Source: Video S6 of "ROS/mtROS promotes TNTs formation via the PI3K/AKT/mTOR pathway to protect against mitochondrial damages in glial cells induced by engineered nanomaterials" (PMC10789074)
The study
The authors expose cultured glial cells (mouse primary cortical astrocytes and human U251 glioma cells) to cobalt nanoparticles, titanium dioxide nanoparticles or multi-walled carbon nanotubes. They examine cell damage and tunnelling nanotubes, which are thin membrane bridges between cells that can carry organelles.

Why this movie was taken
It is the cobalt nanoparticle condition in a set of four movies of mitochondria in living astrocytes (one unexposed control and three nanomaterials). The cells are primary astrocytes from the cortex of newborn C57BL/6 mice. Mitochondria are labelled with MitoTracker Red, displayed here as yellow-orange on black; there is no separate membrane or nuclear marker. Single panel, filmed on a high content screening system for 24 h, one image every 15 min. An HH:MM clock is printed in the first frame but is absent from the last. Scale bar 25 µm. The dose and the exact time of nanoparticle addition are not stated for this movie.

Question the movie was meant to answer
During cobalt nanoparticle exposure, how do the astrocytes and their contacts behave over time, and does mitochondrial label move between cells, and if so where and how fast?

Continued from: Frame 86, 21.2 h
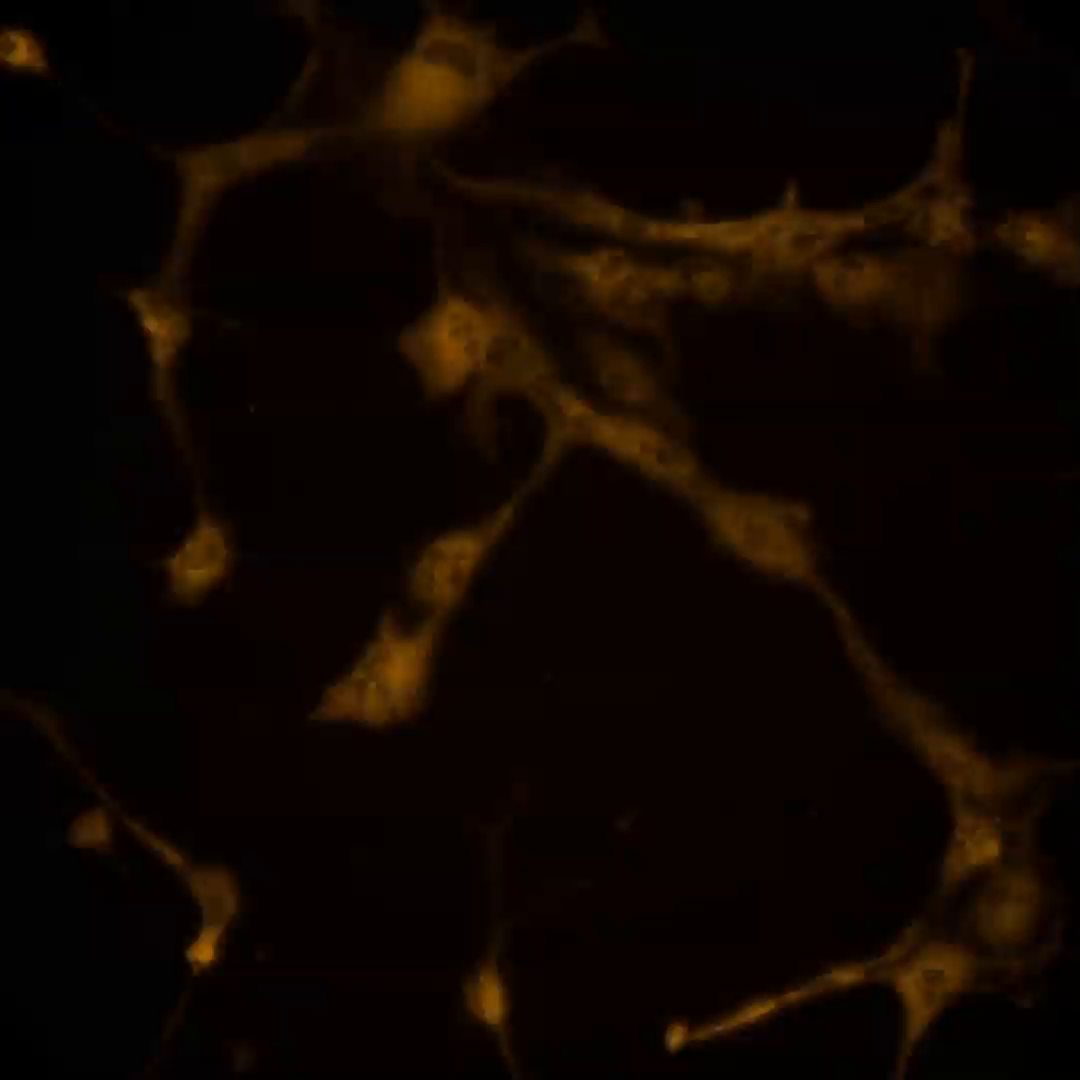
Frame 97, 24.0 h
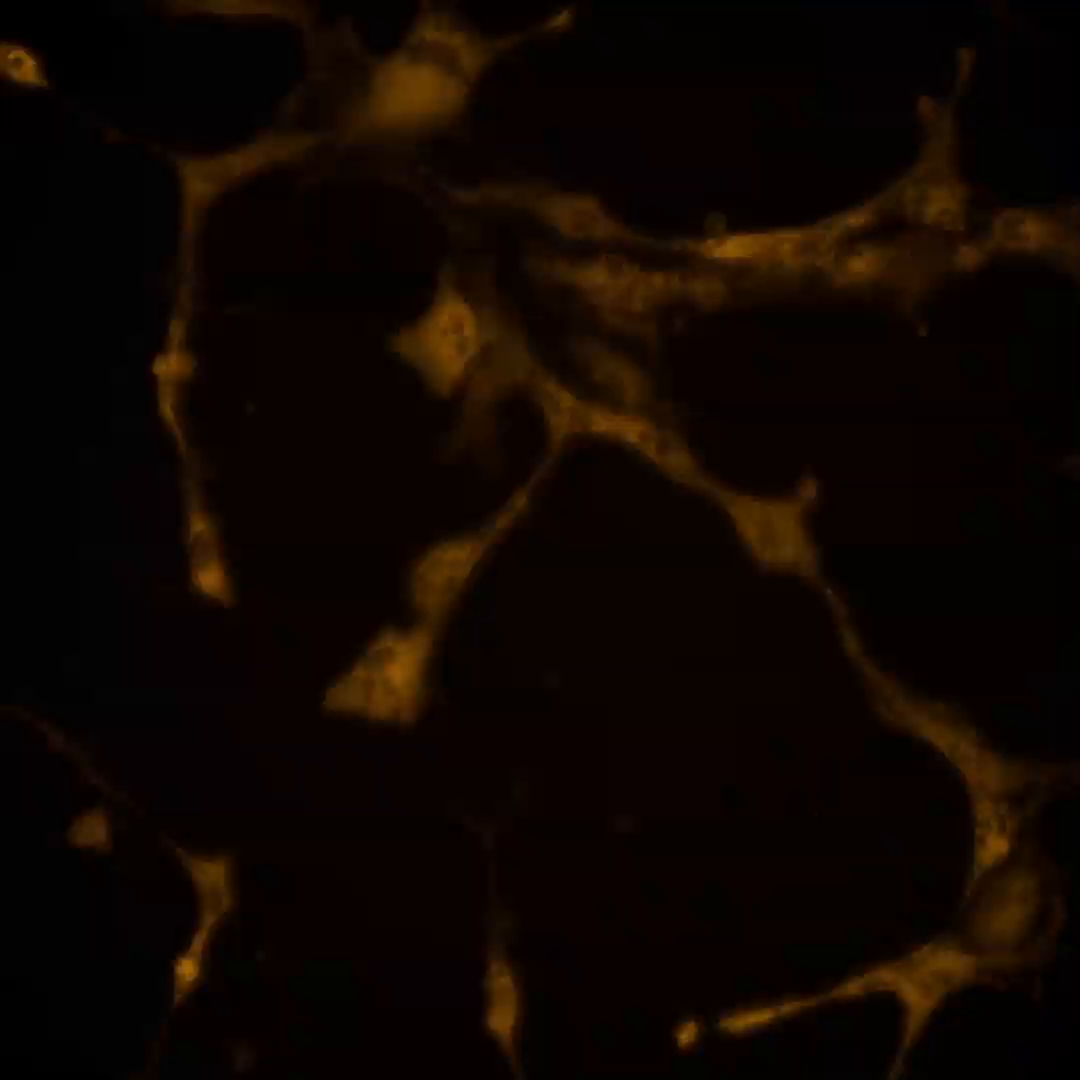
The upper-left astrocyte body that moved down the tail is stretching out again: the rounded body narrows into a tapered spindle, and its tip advances slightly. Behind it, a labelled knot creeps about 15 µm along the linking process, and label between knot and body becomes more continuous. This is the closest approach to organelle transfer here, but the slow pace better fits cytoplasm or a second cell following, and no arrival is seen.

The lower-right spindle's bright bead is now separated from its process by a visible gap of several micrometres, while the bead itself has shifted only slightly. The neck has probably pinched or thinned, which may leave a fragment. The chain's link toward that group narrows to a fine strand at its upper end, while the right-edge cell closes its gap with the upper-right cells as they draw in their lower margin. The bottom cell lengthens, and the upper-left corner strand persists. The lower-left compact body is now isolated, as the fine process that passed it has faded to background there.

The movie ends with remodelling and local losses, but no widespread death, proven transfer or change attributable to cobalt alone.

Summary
Astrocytes adhere and spread through their actin and adhesion systems, and their processes hold them in contact. MitoTracker reports where mitochondria lie and, less directly, their membrane potential. During the first two hours the network held while individual cells reorganised. From about 02:00 to 04:00 several cells drew in their margins. Some changes reversed: one cell's tight perinuclear label at 07:13 had spread out again by 10:41. Over the whole movie, though, contraction outweighed re-spreading: the labelled footprint shrank by about 40% from 01:44 to 24:15, as broad sheets became narrow cords and spindles. The unexposed control shrank by a similar 45%, and its cell signal faded as much in the first 11 hours, by nearly half in both. Neither trend therefore points to cobalt. Culture or imaging conditions, bleaching and dye loss could each contribute. Each condition is one field, so a modest cobalt effect could be hidden. Late on, from about 18:11, one cell body moved down its own tail. Most cells stayed attached, with no widespread lysis.

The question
The movie answers this partly. Contacts are clearly dynamic: broad links at 00:00 and 00:52 become thinner by 17:37 and at the end, while other processes extend. Thin strands appear or persist, and the control has them too; without a membrane or actin marker none is proven to be a tunnelling nanotube. I saw no labelled cargo leave one cell and arrive in another, so transfer is not shown and has no measurable speed. A bright spot near one cell-to-cell process faded before entering it. The best candidate, moving at about 15 to 20 µm per hour from 19:21 to 23:23, proved to be probable cell-body translocation. Even an arrival would need care, because MitoTracker can reach neighbouring cells without mitochondria [PMC13030966] and can label other membranes [PMC10917768]. Rates follow the printed clock. It reaches 24:15 thirteen frames before the end; if the stated 15-minute interval is right, true speeds are about 15% higher.

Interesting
1. The upper-left astrocyte, or a slender overlapping cell, moves its body down a pre-existing tail whose tip stays almost fixed late in the move, stalls, then stretches again. This could be nucleus-led, saltatory migration. The several nucleus-like areas in the starting body favour a second cell. I am moderately confident it is body movement. Nuclear and membrane labels, with myosin II or microtubule inhibition, would test it.

2. Labelled bodies may be left behind as cells withdraw. The lower-left body stays nearly in place, its cell's process draws past it between 17:37 and 21:04, and no signal joins them at the end. The lower-right bead also ends beyond a gap. They could be shed cytoplasm, migrasome-like remnants or debris. Confidence is low, because a thin unlabelled neck could remain. Membrane labelling and correlative electron microscopy would decide.

3. The lower-edge cell's perinuclear gathering at 07:13 reverses by 10:41. This could be reversible, stress-linked mitochondrial transport, or simply a thicker cell centre. I am confident of the label change, not its cause. A cytoplasmic volume marker, z-stacks, a potential-independent mitochondrial reporter and more unexposed fields would separate these.

